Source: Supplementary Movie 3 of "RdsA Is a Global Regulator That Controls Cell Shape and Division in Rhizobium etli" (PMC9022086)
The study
RdsA is an essential gene of this nitrogen-fixing bacterium and encodes a predicted hybrid histidine kinase, a sensor protein of a two-component system. The authors put it under a cumate-inducible promoter (conditional knockdown strain cKD24) and study the cells when the protein is depleted. In related Rhizobiales, wild-type rods add new envelope at one pole only, the new pole.

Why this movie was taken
It follows a living cKD24 cell without cumate, so with low rdsA expression. Cells were grown in rich PY medium for 9 h, then placed on a 1% agarose pad in MMY minimal medium at 30 °C. Single panel, grey-scale DIC (100x objective), no fluorescent marker; a tight crop with parts of neighbouring cells at the edges. One frame every 10 min, stated interval 4:00 to 6:10 h of recording. No scale bar or running clock is visible; the lower part of each frame is printed caption text.

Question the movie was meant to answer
How do the shape and outline of a cell depleted of RdsA change over about two hours, and does it divide?

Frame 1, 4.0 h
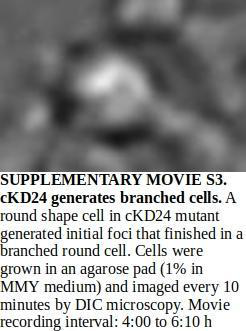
The cell at the centre is a cKD24 *Rhizobium etli* that has stopped being a rod: it has had 9 h of growth in PY, apparently without cumate, plus about 4 h on the pad, so each round of growth has probably diluted the remaining RdsA. In related Rhizobiales, a rod keeps its width because its peptidoglycan wall, stretched by turgor, receives new material only at the new pole, before growth moves to midcell for septation. RdsA is a predicted hybrid histidine kinase, so it probably senses a signal and passes phosphate through its receiver domain to partners that change gene expression; which of these control growth or division cannot be seen here. The movie tests whether a cell short of RdsA can still confine envelope growth to one site and divide.

At present the cell has a broad, rounded body with no clear long axis, consistent with wall insertion that has spread beyond one pole. No constriction or septum can be made out. The DIC shading, bright on one flank and dark on the opposite one, reflects optical gradients, so the brightest patch cannot be read as a growth focus. A fainter arm beside the body could be an early outgrowth or an adjoining neighbour; later frames must decide.

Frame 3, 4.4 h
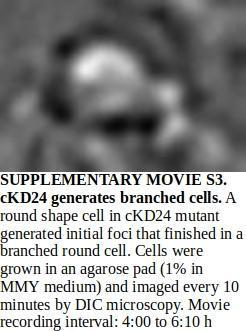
The RdsA-depleted cell now seems to be concentrating envelope growth at a site on its flank rather than swelling: its rounded body keeps the same width, while the ambiguous arm sharpens by 4.2 h into a short projection joined to it without a break. By 4.4 h the arm shows two lobes, and the outer one has swung by about 35 degrees around the inner one. This favours an outgrowth over a neighbour for the inner lobe; the faint patch farther out stays separate and probably belongs to another cell.

A likely mechanism is that the machinery normally held at the new pole has assembled at an ectopic site, where local peptidoglycan insertion lets turgor push out a pole-like tip. A swing this large within about 10 minutes is too fast for wall growth alone. The arm may be hinging at a constriction, as a dividing rod often does at its division site; a touching neighbour being pushed aside, or tilting and refocusing, could look the same. No septum is resolved in the arm or the body.

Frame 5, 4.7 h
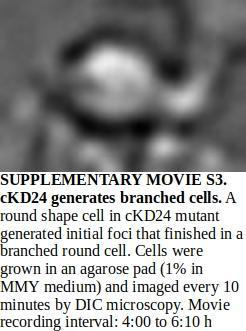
The RdsA-depleted cell now keeps one part of its arm and loses contact with the other. The inner lobe stays joined to the body by a continuous grey neck and by 4.7 h points obliquely away from it, so wall insertion is probably concentrated there: turgor pushes on the whole envelope, yet the body keeps its width. The cell has probably kept the ability to build a pole-like growth zone but not to place it normally. Part of the apparent lengthening could still come from tilting.

The outer lobe, connected at 4.4 h, is cut off by a dark gap at 4.5 h that widens through 4.7 h. It may be a neighbour that had been touching the branch, or a small bud that has pinched off. A bend followed within tens of minutes by a gap is how a wild-type daughter leaves in another film of this study, and a round cKD24 cell in the same set appears to cut off one arm and then grow another. No septum was resolved here, so both readings stay open. The main body remains undivided.

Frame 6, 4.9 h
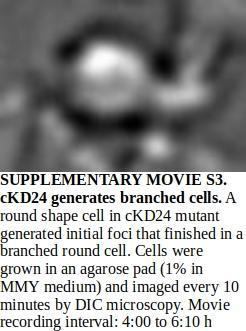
The RdsA-depleted cell is still putting envelope growth into its branch. Allowing for a small shift of the whole field, the arm reaches farther from the body than at 4.7 h, by about a tenth of the body's width, and grey continuity with the body persists. That is consistent with a growth zone working at or near the far end while the body adds nothing measurable to its own width.

A fainter spur rises from the outer part of the arm and fades into a dim cell lying behind it. It is probably that neighbour's end seen against the arm, although a splitting tip could look the same. In *Agrobacterium*, a relative, loss of the pole organiser PopZ makes growth poles split and cells branch (PMC5686542), and depletion of the growth-pole ring protein GPR leaves most cells round, with wall synthesis spread around them (PMC8262873). Whether RdsA acts through such factors is unknown.

The body remains round, without a septum. The small outer lobe stays separate, which fits either a neighbour or a detached bud.

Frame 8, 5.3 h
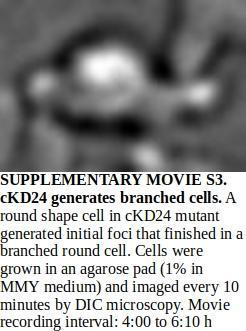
The RdsA-depleted cell now seems to be growing from a second site, roughly opposite the first branch. At 5.1 h only a faint spot lies beyond that flank; by 5.3 h the flank is drawn into a broad shoulder with a compact, bright tip just beyond it, and a common dark rim runs around both. The link between tip and shoulder is hardly brighter than the surroundings, so their continuity is not yet secure. If both arms belong to this cell, more than one pole-like zone is probably active, as though it can still build growth poles but not restrict their number. The tip appeared within one interval, faster than wall growth should allow, so it has probably partly risen into focus, and a neighbour touching the shoulder is not excluded.

The first branch also reaches farther, by about another tenth of the body's width since 4.9 h, with a distinct tip beyond a dimmer neck. This fits growth at the tip, but DIC cannot show where wall is inserted. The spur behind this tip is now set apart from it by a darker gap, so it belongs to a neighbouring cell. No septum or separation is resolved.

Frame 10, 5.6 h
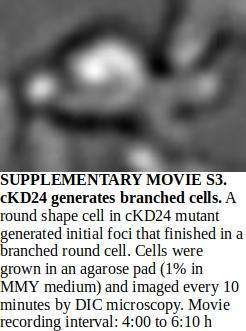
The RdsA-depleted cell now appears to be branching again: a second limb leaves the neck of the first arm close to the body. A faint extension turns off the neck by 5.4 h, and by 5.6 h it stands out as a continuous limb at about the same length, running obliquely past the small separate lobe and giving the arm two diverging limbs. Probably a new pole-like zone has formed beside the old one, so turgor is extending wall in two directions. The limb covers more than half a body width when first seen, too much to grow in about 10 minutes, and the original tip dims at the same time. A focus or tilt change has therefore probably revealed a limb that was already there.

The first arm still lengthens slightly despite its dimmer tip. The opposite tip becomes brighter and larger and is now more clearly linked to the shoulder, which supports a stable second site, though it has not moved farther out. The body shows a curved inner contrast that is not a septum, and it remains undivided.

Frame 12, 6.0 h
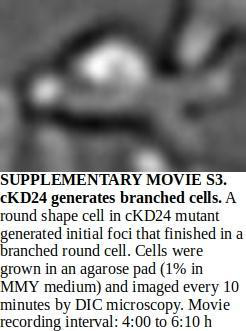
The RdsA-depleted cell is now lengthening both limbs of its fork without starting a new branch. Allowing for a small drift of the whole field, the second limb grows by about 15% of the body's width between 5.6 and 6.0 h and looks broader at its base, while the first limb gains about 8%. Steady lengthening over two intervals supports a real fork over a brief focus change, though both limbs are faint and blurred at their ends.

The crotch between the limbs keeps its place relative to the body while the ends move outward. That is what growth near the tips predicts, since wall inserted along the shared neck would carry the crotch away from the body; only a wall label could confirm it. The opposite knob stays joined to the shoulder at the same distance and size, so that site is probably slow or stalled.

The body keeps its width, and no septum or separation is visible. The cell is therefore still adding envelope in its branches while its body does not divide; whether chromosome replication continues cannot be judged from DIC.

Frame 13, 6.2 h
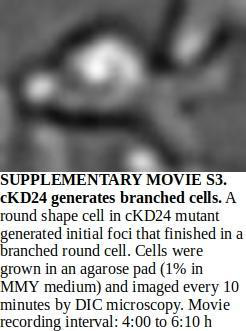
The RdsA-depleted cell ends the recording as a branched cell whose rounded body has not divided. Once the drift shared with its neighbours is allowed for, both limbs of the fork still seem to edge outward, each by about 4% of the body's width, close to the limit of what can be measured. The crotch and the opposite knob keep their places, which again fits growth near the limb ends and a stalled second site. The second limb now reads as a clearer grey extension from the neck, which strengthens the case for a true fork, while the first limb's tip is dimmer, probably from focus.

The curled contrast inside the body has changed slightly without forming a constriction, and may reflect uneven thickness or inclusions such as storage granules.

Over about two hours, this cell probably kept building envelope at several pole-like sites while its body did not divide; whether the small lobe that parted from the arm was a released bud is unsettled. RdsA may therefore help restrict growth to one pole and coordinate it with septation, but whether directly or through downstream genes cannot be judged from one unlabelled cell.

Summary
Related Rhizobiales keep their rod shape by inserting new envelope at the new pole, then moving growth to midcell to divide. RdsA, a predicted hybrid histidine kinase, may help control where and when this happens. At 4.0 h the RdsA-depleted cell was already rounded, so its loss of rod shape predates the movie. By 4.2 h a narrow arm stood on one flank. Its outer lobe swung round and parted from it between 4.4 and 4.5 h, either a neighbour or a small bud pinching off. The inner part stayed attached and from 4.7 to 6.2 h lengthened by about 40% of the body's width, which suggests that wall insertion was concentrated there. By 5.3 h a compact knob had appeared beyond the opposite flank, probably a second pole-like site. By 5.4 h a second limb was visible on the arm's neck, and it lengthened from 5.6 to 6.2 h. The body kept its width and did not divide. The cell probably can still build growth zones but not limit their number or place. Wall insertion was not labelled, so this mechanism is inferred from shape.

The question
The movie answers the question partly. The outline changes from a rounded body (4.0 h) to one with an arm (4.7 h), then an arm and an opposite knob (5.3 h), then a forked arm and knob (5.4 to 6.2 h). The first arm is the best-supported change; the knob and the start of the second limb are less certain, because each appeared abruptly and neighbours or focus changes could contribute. The rounded body shows no septum and does not divide. Whether the arm released a bud at about 4.5 h is open, because no septum was resolved there. Other films of the study help: a wild-type rod grows from one end and divides within about 2.3 h, and other round cKD24 cells can divide or appear to cut off an arm. Depletion therefore need not abolish division, and this cell's lack of it may be one outcome among several. One cell cannot show that RdsA loss is the cause, but knocking down *rdsA* by an independent method also gave round cells and lower numbers of rods (PMC12236228).

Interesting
The knob appears roughly opposite the first arm and then hardly moves. The sites may be remnants of the cell's original poles, one active and one stalled; in *Sinorhizobium*, loss of an FtsN-like protein can place growth at the old pole (PMC7822825). I have low to moderate confidence, because a patch near that flank at 4.0 h could be a neighbour that later touched it. Pulse-chase labelling with fluorescent D-amino acids and a tagged polar protein would test this.

The second limb leaves the neck, not the tip, and then the crotch stays put while both ends move outward. Older wall may therefore be able to start a new growth zone that works near its tip. My confidence is moderate for the fork and low for its origin, since focus may have revealed a limb already present. Time-lapse z-stacks with a membrane dye and wall label would help.

Arms extend while the body keeps its width, with a curled contrast inside. Synthesis may be diverted to the arms, and the body may hold storage granules or a disordered nucleoid. My confidence is low; volume measurements, Nile red and DNA staining would separate these possibilities.

